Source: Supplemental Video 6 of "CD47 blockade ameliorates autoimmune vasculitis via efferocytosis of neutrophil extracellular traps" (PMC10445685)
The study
The authors ask whether CD47, a surface "don't eat me" signal, affects how macrophages clear (efferocytose) neutrophils induced to form NETs by patient ANCA-IgG, using human cells, patient kidney tissue and a mouse model.

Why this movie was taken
It is one of five time-lapse cocultures (Videos 2-6) comparing nonstimulated neutrophils, apoptotic neutrophils, and NETs untreated, with control antibody, or with anti-CD47 antibody. The file has no descriptive caption; from the order in the matching figure this is probably ANCA-induced NETs pretreated with anti-CD47 antibody (10 µg/mL, 30 min), but that is unsure. Green: human neutrophils labelled with CMFDA. Red: human monocyte-derived M1 macrophages labelled with PKH26. About 100,000 neutrophils were added to 20,000 macrophages. Single panel, fluorescence, one image every 7 min from the start of coculture; printed clock 0:00:00 to 1:03:00 (h:min:s). No scale bar visible.

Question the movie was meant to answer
Do macrophages take up the neutrophils during the first hour of coculture, and if so, when and how many?

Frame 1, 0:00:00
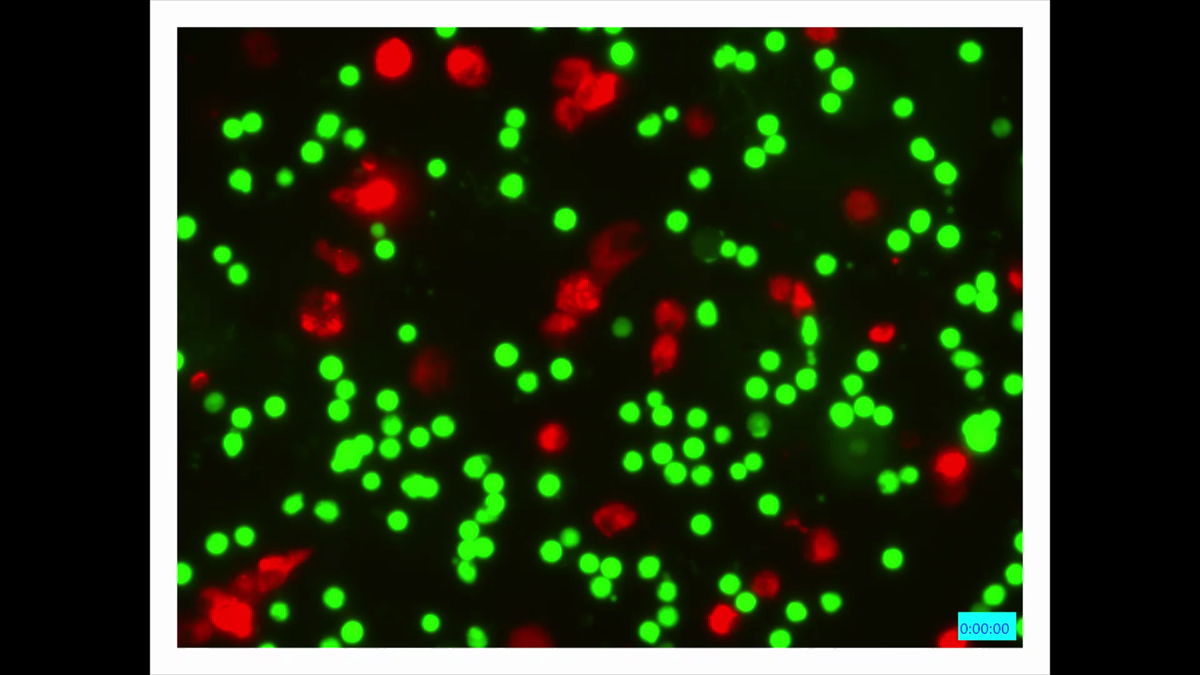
Human M1 macrophages are meeting neutrophils that ANCA-IgG has probably driven toward NET formation, at about five neutrophils per macrophage. In efferocytosis generally, a macrophage binds a dying cell through "eat me" ligands such as phosphatidylserine, extends an actin-driven cup around it and digests it in a phagosome. CD47 on the target opposes this by engaging macrophage SIRPα, which recruits SHP phosphatases and restrains the cytoskeleton. If this is the anti-CD47 condition, the test is whether lifting that brake promotes uptake.

At time zero the two populations are still essentially separate. Most neutrophils are round, bright and singly spread or in small clumps, so they retain cytosolic CMFDA and their membranes are largely intact. A few are faint, and a couple are enlarged and hazy, perhaps swelling or leaking dye as in lytic NET formation, though cells out of focus would look similar. DNA is unlabelled, so NETs themselves cannot be confirmed. Macrophages range from rounded to elongated, and some carry PKH26 in patches, probably internalised membrane. Some neutrophils lie near macrophages, but I see no convincing CMFDA-filled body inside one. Uptake would require a neutrophil to become enclosed by a macrophage and move with it; overlap alone could be stacking.

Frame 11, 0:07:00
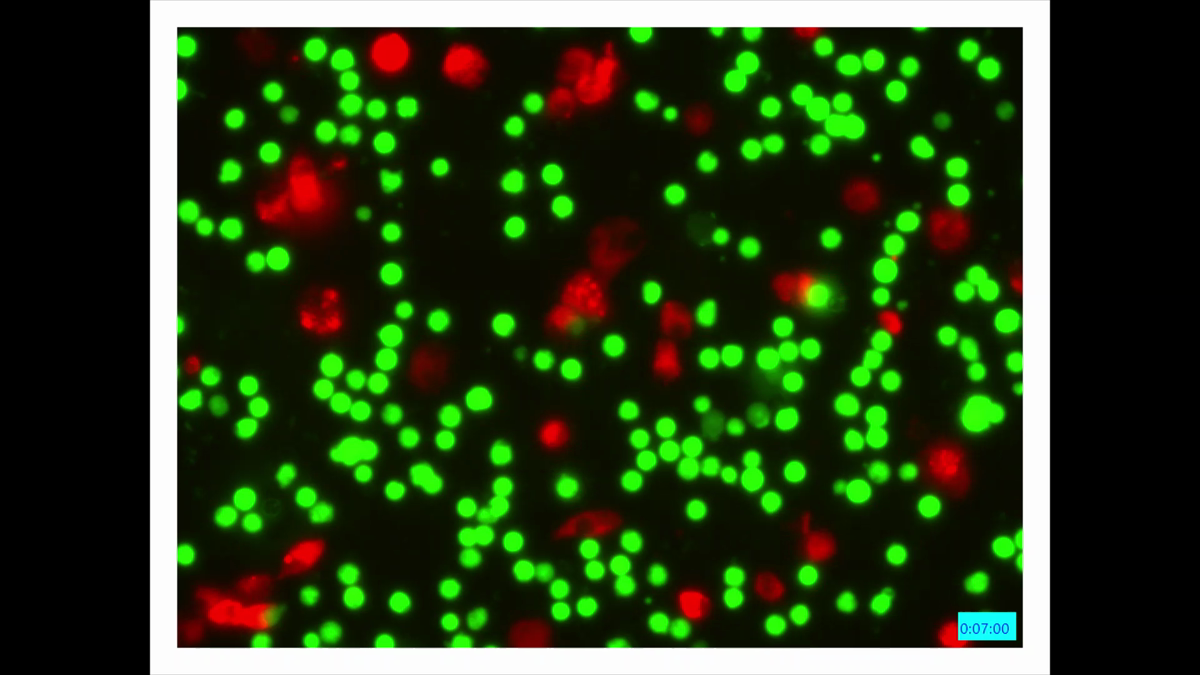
The macrophages have begun making contact with neutrophils, and the first candidate uptake appears by 7 min. A paired macrophage right of centre now has a bright neutrophil against one end, where CMFDA overlaps PKH26 inside a diffuse halo. This could be early cup formation, but a leaking or out-of-focus neutrophil lying on top would look the same. A macrophage in the lower left cluster also has CMFDA at its edge, and the granular central one has a faint patch. None is clearly enclosed yet.

Clearly more neutrophils are now in view, many in rows and loose groups; most are probably still sinking onto the macrophage layer, so encounters partly reflect delivery rather than chasing. Macrophages are nonetheless motile: the large upper left cell has shifted and spread, and another has stretched into a spindle, consistent with actin remodelling. Most neutrophils remain round and bright, untouched beside macrophages. The large hazy neutrophil seen at the start is gone, having lysed or drifted away.

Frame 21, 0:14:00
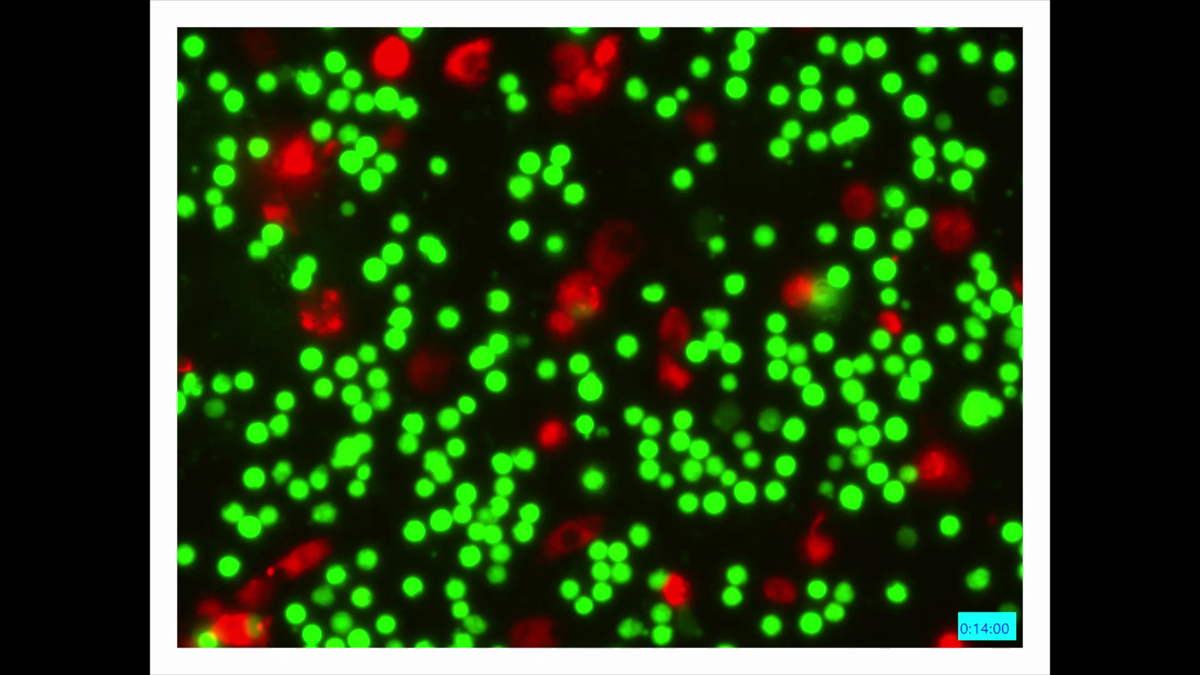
The macrophages have moved from touching neutrophils toward probable early uptake, though only in about three of the roughly 25 in view. The granular central macrophage gives the best case: the faint CMFDA patch at its margin now lies within its PKH26 outline, as expected if an actin cup is drawing in a pale, perhaps dye-depleted neutrophil. In the lower left cluster, one macrophage also holds CMFDA further inside its edge, and a second overlap has appeared beside it. Stacking remains possible for both.

The paired macrophage right of centre is now more ambiguous. Its haze persists, but the bright core is gone and a bright neutrophil sits at the haze's rim. That cell may have slid off, or the original may have lysed and left its dye behind.

Other macrophages are remodelling without visible cargo: one has become crescent-shaped and another has lengthened a curved process. Neutrophils keep arriving and shifting, and nearly all stay round and bright, so contact alone rarely leads to engulfment by 14 min.

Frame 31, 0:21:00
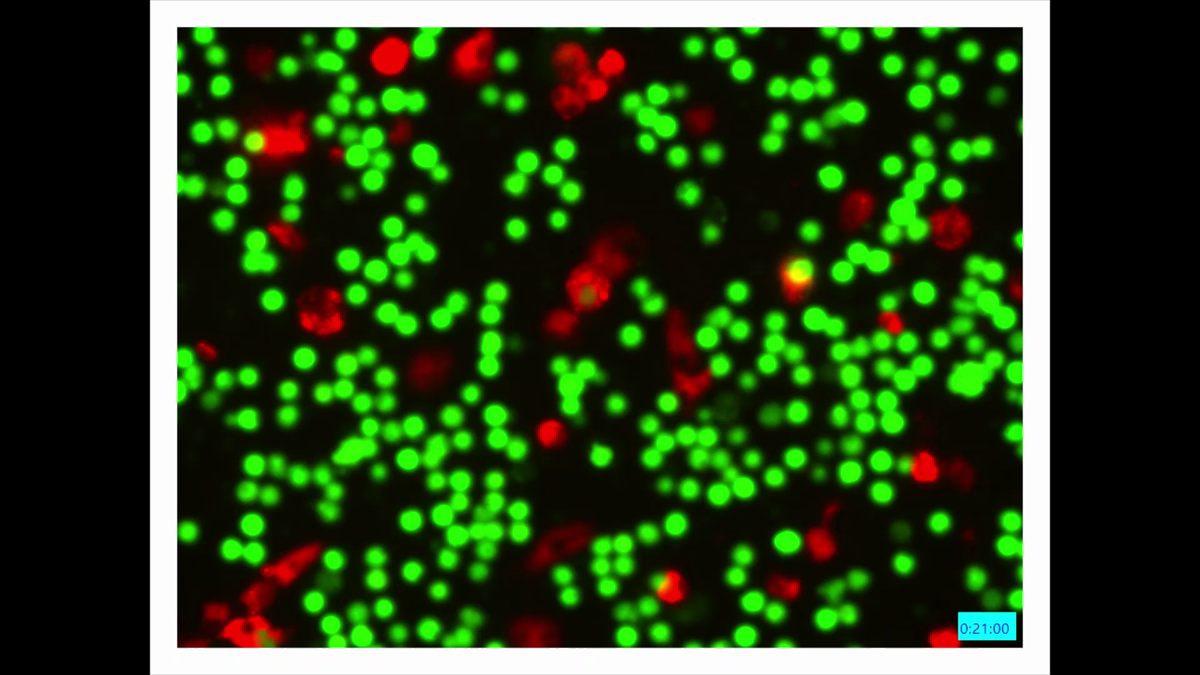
The granular central macrophage has probably completed its engulfment: the pale CMFDA patch that sat at its margin is now a compact round body well inside the cell, ringed by PKH26. That is what a closed phagosome would look like, and it makes simple stacking less likely. The cargo is less than a third as bright as the free neutrophils, which suggests a cell that had already lost dye, though quenching by overlying macrophage material could contribute.

The lower left macrophage has slid toward the field edge and carried its own pale CMFDA patch along near its lower end, so that overlap behaves like attached or partly engulfed cargo rather than a chance crossing.

New encounters are also forming. The curved macrophage has sent a process out to a bright neutrophil beside it, consistent with active reaching. The macrophage right of centre has lost its haze, so the dye probably dispersed, and now has a sharp, bright neutrophil overlapping its upper end, held in a cup or lying on top. The large upper left macrophage has flattened into a band with a neutrophil at its tip. A lower central macrophage overlaps the neutrophil at its edge, and one at lower right has a small neutrophil touching it.

Only the central body is convincingly internal; most neutrophils remain round, bright and free.

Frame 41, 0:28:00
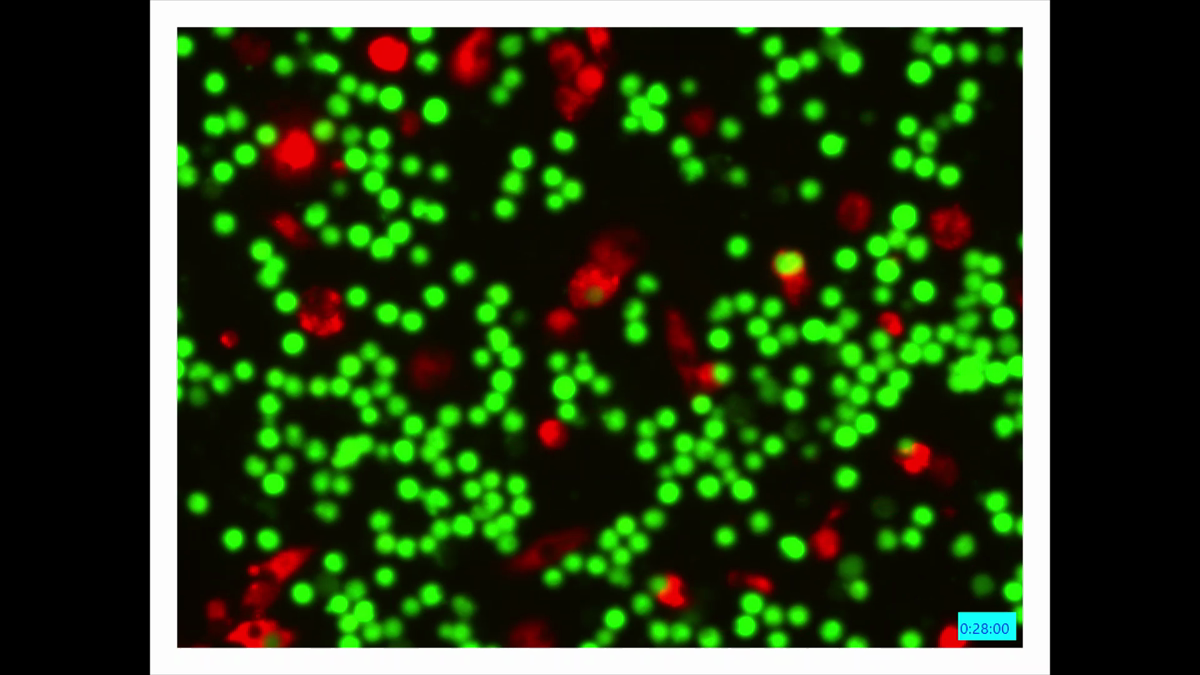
The central macrophage now meets the stronger test for engulfment: it has changed shape and shifted slightly, and its pale CMFDA body has moved with it, still inside the PKH26 outline. The cargo has hardly dimmed further, so I see no sign of digestion yet.

The lower left macrophage gives a second good case: its pale CMFDA body, carried along since early contact, is now largely bordered by PKH26 at the lower end of the cell. The edge of the field partly cuts this cell, so closure cannot be confirmed.

The macrophage right of centre is probably holding its neutrophil. The two moved together as the macrophage drew out into a tapered body, with the target still bright at its broad end, as in a cup or new phagosome. Firm adhesion alone could do the same.

Binding is not always productive. The large upper left macrophage has rounded up and no longer overlaps the neutrophil at its tip, so that contact apparently failed. Meanwhile, the curved macrophage has brought the bulk of its lower end against the neutrophil its process had reached, and the one at lower right now overlaps the neutrophil beside it. The lower central overlap persists. Most neutrophils remain bright and free, so uptake is still limited to a few macrophages.

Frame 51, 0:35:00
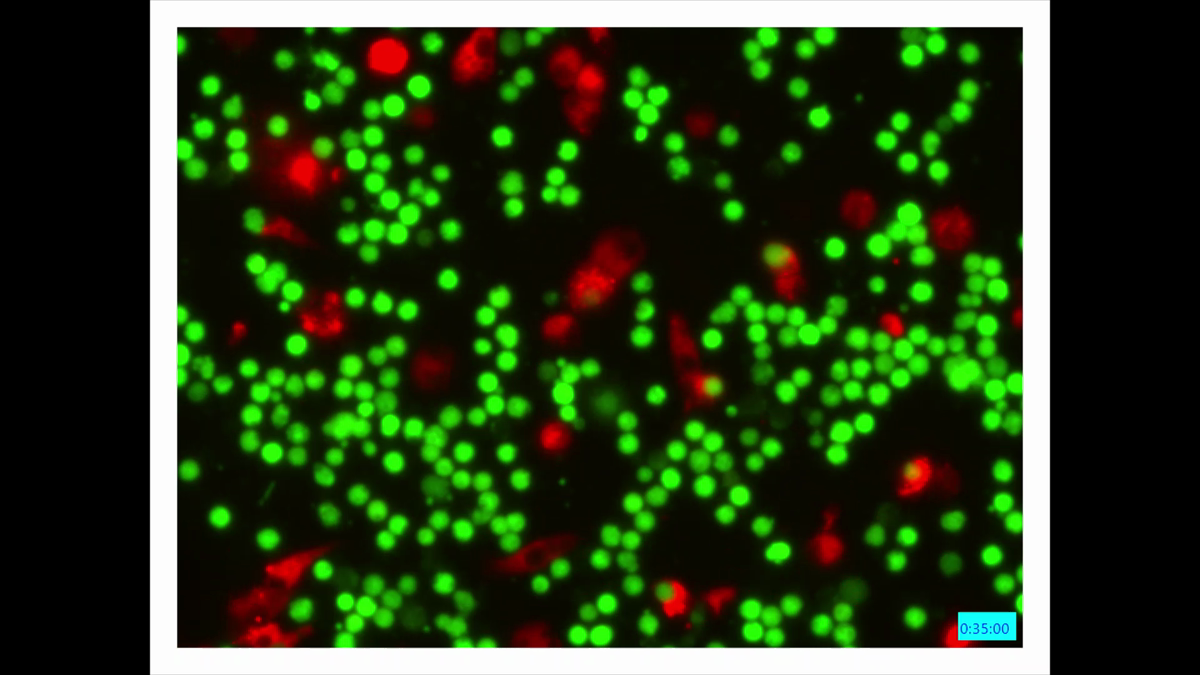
Several macrophages are now drawing bound neutrophils inward, so engulfment has spread beyond the central cell. The clearest advance is at lower right, where CMFDA that sat on the macrophage's edge now lies within its PKH26 outline, as expected if a cup is closing, and has dimmed by about a third. The curved macrophage overlaps its neutrophil more deeply at its lower end. The lower central macrophage has formed a notch around its dimming neutrophil, and a second, pale body has appeared on its other side. The macrophage right of centre still carries its target, now clearly duller. Free neutrophils have dimmed much less, so dye leakage, overlying membrane or quenching of the fluorescein-based dye in an acidifying phagosome are all possible.

The central macrophage retains its cargo, only faintly visible. The lower left macrophage has spread and moved partly out of the field, taking the position of its cargo with it, so the loss of that patch from view does not show release. A small left-hand macrophage has newly stretched to touch a dim neutrophil.

Small CMFDA particles are visible but are no more frequent than earlier sharply focused views would give, so they do not establish fragmentation; a new large, hazy body could be a leaking or out-of-focus neutrophil. Most neutrophils remain bright and free.

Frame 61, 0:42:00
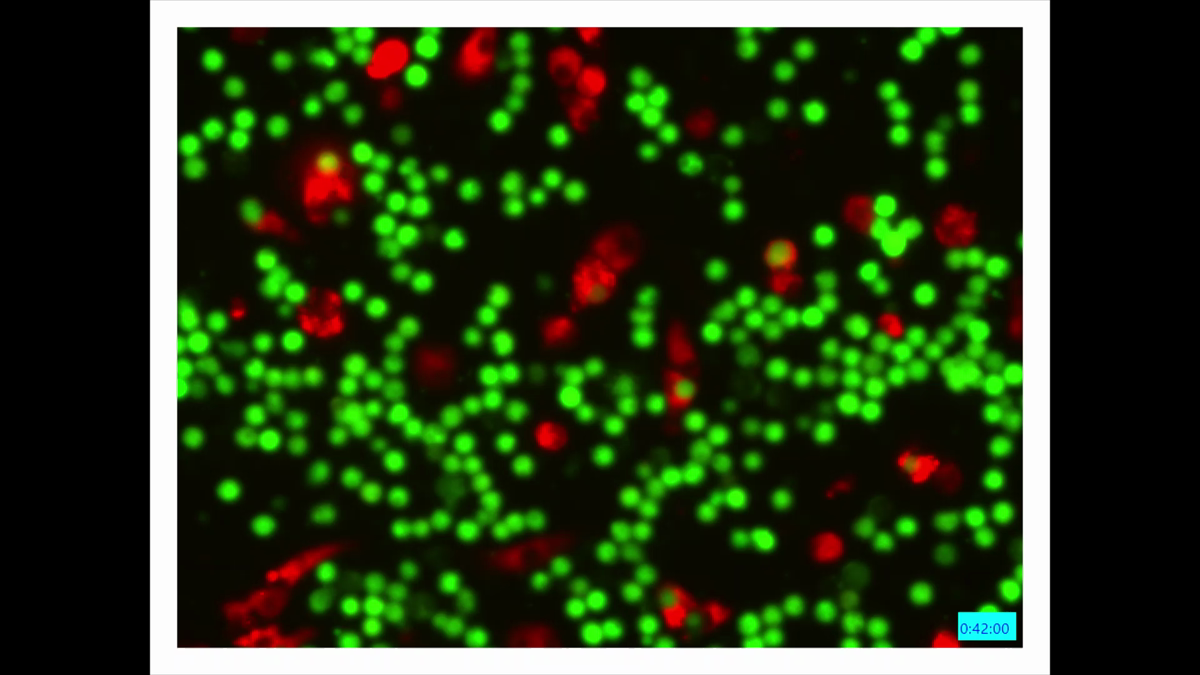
Macrophages are now completing engulfments they began earlier. The one right of centre gives the clearest case: PKH26-labelled membrane, which only partly bordered its neutrophil at 35 min, now rings it. That fits a cup closing into a phagosome and makes simple adhesion much less likely. The lower right macrophage has opened into lobes on both sides of its CMFDA body, which has dulled by about a further third. Free neutrophils also dim, probably by bleaching, but by only about a tenth, so phagosome acidification, dye loss or overlying membrane must add to it.

The curved macrophage has gathered more of its body around its neutrophil. The lower central macrophage now extends a thin PKH26 rim around its dimming neutrophil, so that contact is advancing too.

The large upper left macrophage, whose earlier contact failed, has spread again and overlaps a bright neutrophil at its upper edge, so a failed contact does not rule out another attempt. Glare from this very bright cell makes it unclear whether the neutrophil is inside. A pale neutrophil now lies close to its lower edge.

The central macrophage keeps its dim cargo, and the small left-hand one remains only in contact. About six macrophages are engaged, roughly half with convincingly internal cargo. The hazy body has gone, so I cannot claim progressive neutrophil fragmentation. Most neutrophils remain free.

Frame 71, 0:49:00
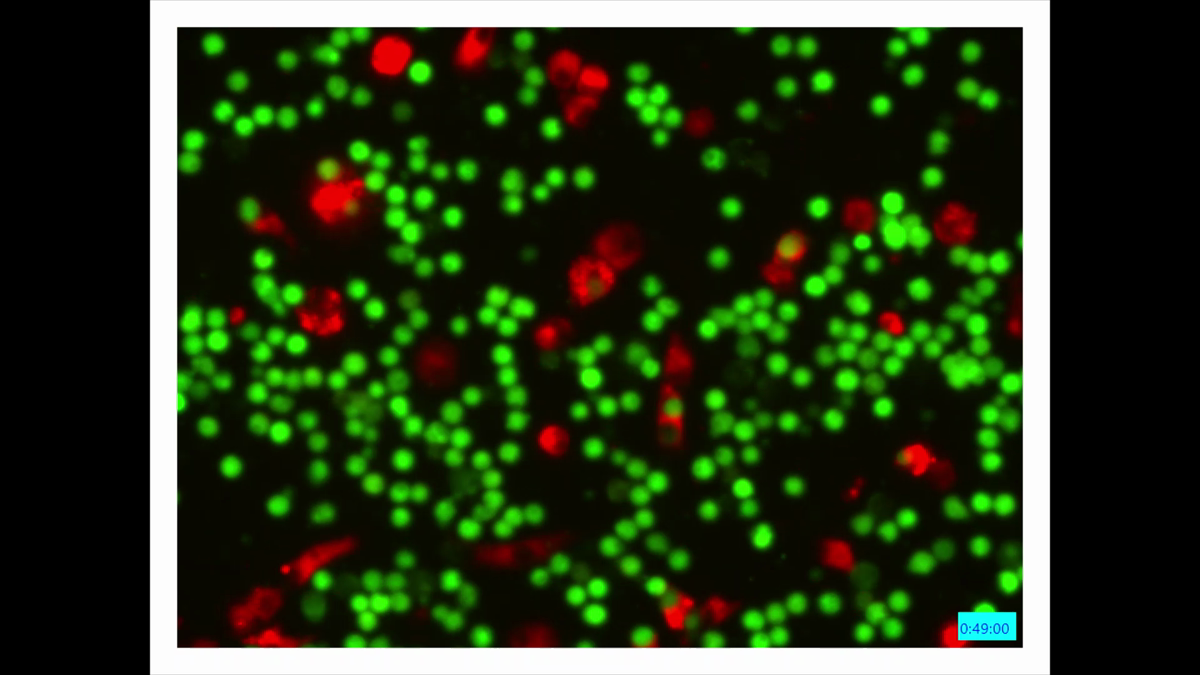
The curved macrophage has probably finished pulling in its neutrophil. The CMFDA body that sat at its side at 42 min now lies across its midline, with PKH26 above and below, and has shifted as the cell straightened. A very faint round body beneath it, also bordered by PKH26, could be a second, dye-poor cargo, but a vacuole or the nucleus would look similar. The macrophage right of centre has tilted and carried its ringed neutrophil along, which strengthens the case for a closed phagosome. The central cell rounded up with its dim cargo still inside.

At lower right, the CMFDA body lies near the margin of the compacted cell, but only a thin PKH26 border is seen on that side. It has moved with the cell and kept fading faster than the free neutrophils, so it is probably still held or internal. The lower central macrophage keeps its thin rim around its own fading target.

The large upper left macrophage has pulled back, leaving its bright neutrophil mostly outside its upper edge, so this second attempt appears stalled, though still attached. The pale neutrophil that lay beside it is now drawn into its flank, a new probable capture. The small left-hand macrophage has not advanced.

That leaves three convincing engulfments and a probable fourth at lower right; the great majority of neutrophils remain free, though slightly dimmer across the field.

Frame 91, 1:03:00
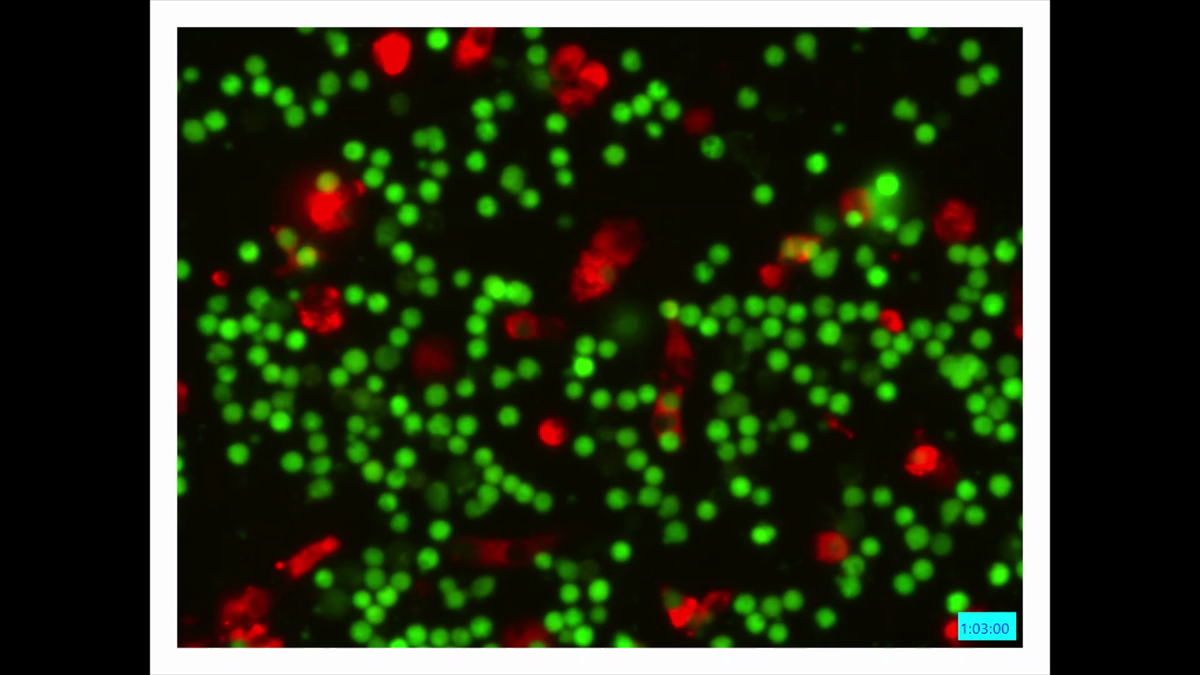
Uptake continues through the hour, and some macrophages appear to take on more than one target. The macrophage right of centre now overlaps two CMFDA bodies side by side, with PKH26 stretched along both, suggesting a second capture. Its original partner has come away below it without visible cargo.

The lower right macrophage has rounded up with its CMFDA body inside, ringed by PKH26. That cargo has lost nearly a third of its signal since 49 min while free neutrophils lost about 15%, as expected if acidification or digestion has begun, although overlying membrane would also dim it. The curved macrophage's bordered cargo fades too. The body beneath it remains faint; a separate bright neutrophil now presses against the lower end. The central cell keeps its cargo, dimming only about as much as the free neutrophils.

The small left-hand macrophage has moved with its neutrophil, now partly rimmed by PKH26, and gained another. The large upper left macrophage drags its bright neutrophil at its edge, while the pale one in its flank has almost vanished, through dye loss or masking. Two further macrophages, below the central cell and toward the lower right, show faint new CMFDA bodies ringed by PKH26.

By 63 min, four macrophages have convincing cargo and several more probable or partial cargo, the first by about 21 min. Most neutrophils remain free. Some are pale, and haze around a clump may mean leakage or defocus.

